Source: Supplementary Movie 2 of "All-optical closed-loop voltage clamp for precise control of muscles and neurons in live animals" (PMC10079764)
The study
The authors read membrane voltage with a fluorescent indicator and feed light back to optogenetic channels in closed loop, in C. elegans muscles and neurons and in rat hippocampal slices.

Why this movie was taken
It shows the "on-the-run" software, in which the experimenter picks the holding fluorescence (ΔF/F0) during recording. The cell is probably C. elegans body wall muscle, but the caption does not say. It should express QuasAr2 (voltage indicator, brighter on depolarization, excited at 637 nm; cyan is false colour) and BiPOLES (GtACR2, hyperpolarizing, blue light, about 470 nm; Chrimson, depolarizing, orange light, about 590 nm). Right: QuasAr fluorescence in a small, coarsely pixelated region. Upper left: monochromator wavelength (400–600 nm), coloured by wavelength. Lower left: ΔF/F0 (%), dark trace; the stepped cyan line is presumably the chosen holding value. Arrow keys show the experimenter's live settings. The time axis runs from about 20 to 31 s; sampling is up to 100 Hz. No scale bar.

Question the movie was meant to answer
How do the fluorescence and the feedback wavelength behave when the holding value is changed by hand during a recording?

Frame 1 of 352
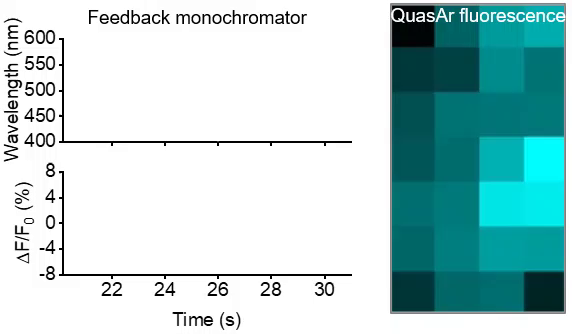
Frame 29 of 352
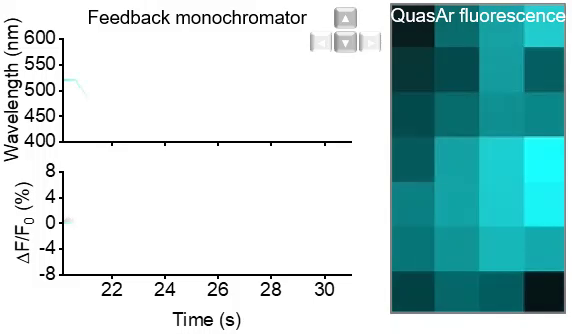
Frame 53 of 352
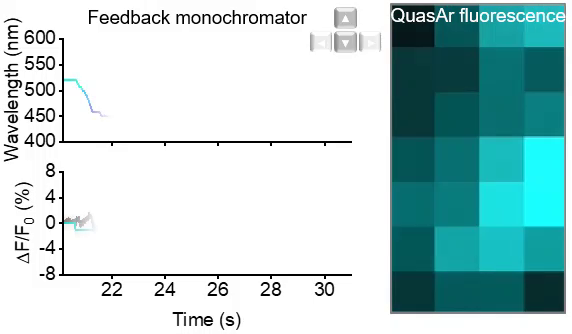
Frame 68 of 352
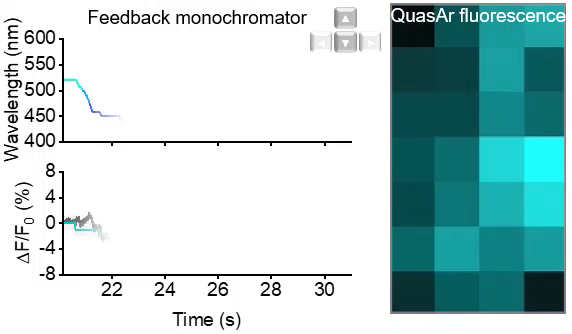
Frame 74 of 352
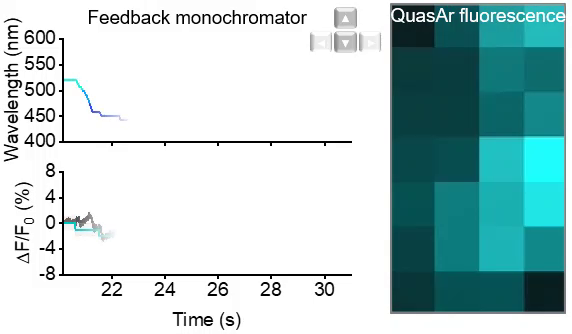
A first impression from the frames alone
The same light accompanies very different QuasAr2 levels, ending with fluorescence well above baseline under blue light. Seen: about 450 nm accompanies roughly -2% near 22 s but 3-4% near 30 s. ΔF/F0 is near 0% at 520 nm at the start but also at about 440-445 nm near 28 s, and reaches about 5.5% at about 457 nm. Any instantaneous, single-valued effect of wavelength, such as stimulation-light bleed-through, autofluorescence or direct QuasAr2 excitation, should retrace itself and so cannot explain the split alone. The system must carry memory. Established: 450 nm is near the GtACR2 peak, and anion current clamps voltage toward chloride reversal. Inference: the memory could be chloride loading, GtACR2 desensitization, slow native conductances, slow QuasAr2 photochemistry, contraction or baseline drift. If it is chloride loading, the blue command would change sign within seconds, which would limit long clamps.

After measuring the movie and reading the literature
Same blue light, different voltage-sensor brightness seconds later
In one recording of one worm muscle cell, the blue light that went with a dimmed voltage sensor went with a brightened one about eight seconds later; roughly half of the split is the size expected from the software's fading correction, and the cause of the rest is untested.

The cause of this effect cannot be tested from the movie: it is one cell, one down-up cycle, without patch recording, the raw trace or a sensor-only control on the same protocol. What can be checked is the effect itself.

The movie shows a worm muscle cell whose voltage-sensor brightness is pushed down and then up by hand while software chooses the light. The first reader saw that the same blue light accompanies very different brightness on the two limbs. That is correct at 5 of 5 wavelengths compared: near 452 nm the plotted signal is -1.55% at 21.9 s and +3.50% at 29.8 s. The recording ends at +5.4% under about 457 nm.

In the plotted trace the gap grows with elapsed time, 0.53-0.70 percent per second. Wavelength alone explains 74% of the variance after 21.3 s; adding a straight-line drift explains 99%.

The image panel gives a partial second reading. At equal plotted signal it dims by 0.30 percent per second, as expected if it is raw and the trace is bleach-corrected; that is my inference. The loop remains in the panel at about half size, at 4 of 4 wavelengths, and the start-to-end rise is about 1.6% instead of 4.9%.

Several measurements cut against a simple drift. The panel gaps do not grow with time (1.4-2.2%). Slopes at constant light are uneven and slightly negative at 407 nm. The first stretch, 521 to 478 nm, brightens as light goes bluer. Twenty-seven of 28 image cells brighten, but only 17 clearly, so a movement contribution is not excluded. The paper's average fading fit errs in the opposite direction.

For the remainder, weakening of the hyperpolarising channel is the simplest candidate. In group data, light creeps bluer while patched voltage stays flat, and currents sag under voltage clamp; sensor-only cells stay flat; the authors say the channels inactivate and feedback compensates. Chloride loading is untested. Its predicted change of sign is not seen in 13 of 13 later steps, though closed-loop data are only correlational. Other recordings vary: one neuron splits less, three of four long holds creep bluer and one redder.

The trace is printed as Supplementary Fig 9F, and +5% under blue light appears in S6I; the loop is not discussed in what I read. It is a real, largely ordinary effect. The useful caution is to check both directions before reading wavelength as current.

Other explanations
1. Bleach correction or baseline error alone. For: divergence of half the drift; creep direction differs between recordings. Against: about half the loop stays in the panel; S1E average fit errs the other way; S7H-K reports no progressive deviation from patch voltage (n = 14, about 7 s, +/-3%). About 20%.
2. GtACR2/Chrimson inactivation alone. For: checks. Against: does not explain the panel/trace divergence; S6L and late S9G,H creep redder. About 12%.
3. Chloride loading. For: direction is right. Against the sign-change version: 13 of 13 wavelength steps after 22.3 s (407-457 nm) go with same-sign brightness changes, also above baseline. This is closed-loop and correlational, and the 521-478 nm stretch goes the other way, so a reversal is unsupported rather than excluded. Loading without reversal is untested. About 5-8%.
4. Movement or focus in a fixed ROI. For: change per cell is only loosely related to voltage gain (r 0.31); 11 of 28 cells are not individually clear. Against: 27 of 28 cells brighten, pattern r 0.977 (18 cells), centroid shifts within about 0.15 cell. About 5%, not excluded.
5. Direct light effects or bleed-through: retrace with wavelength, so cannot make the split alone; S1H also against. Below 2%.
6. Controller memory (I-controller, tolerance band): explains frozen wavelengths, not by itself different brightness under the same light.

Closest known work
Nearest: PMC10079764 (source, opened): same trace in S9F, and inactivation compensated by changing wavelength. Left as new: only the drawn loop in this one cell and the split into a part matching the correction and a remainder.
PMC8313717 (BiPOLES, opened at passages): wavelength sets the balance of anion and cation current, and reversal wavelength depends on voltage and ion gradients; no down-up loop in those passages.
PMC6536681 (GtACRs in C. elegans, opened at passages): stable silencing under long illumination; behaviour, not voltage.
PMC6175909 (soma-targeted GtACR2, opened at passages): stationary currents and dependence on chloride gradient; mammalian neurons, no clamp.
PMC6658528 (abstract opening only): channelrhodopsins desensitise under continuous bright light.
PMC6130974 (abstract opening only): GtACR2 effects depend on the chloride gradient and can depolarise terminals.

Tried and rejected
- Tolerance-band width as the whole cause: 2% full width against plotted gaps up to 5%. Panel gaps (1.4-2.2%) are of that size, so this is weaker there.
- Fixed limb offset for the plotted trace: R2 0.919 against 0.990; with both terms the offset is -0.36%. Not compared for the panel.
- Quadratic drift: no real gain (0.991).
- Sign reversal of the blue command: not seen in 13 of 13 steps after 22.3 s, but closed loop.
- Within-plateau slopes as an independent drift estimate: too uneven.
- Saturated or clipped panel cells dropped; 18 of 28 kept.
- No repeat could be drawn from Movies 1 or 3 (0 of 2).

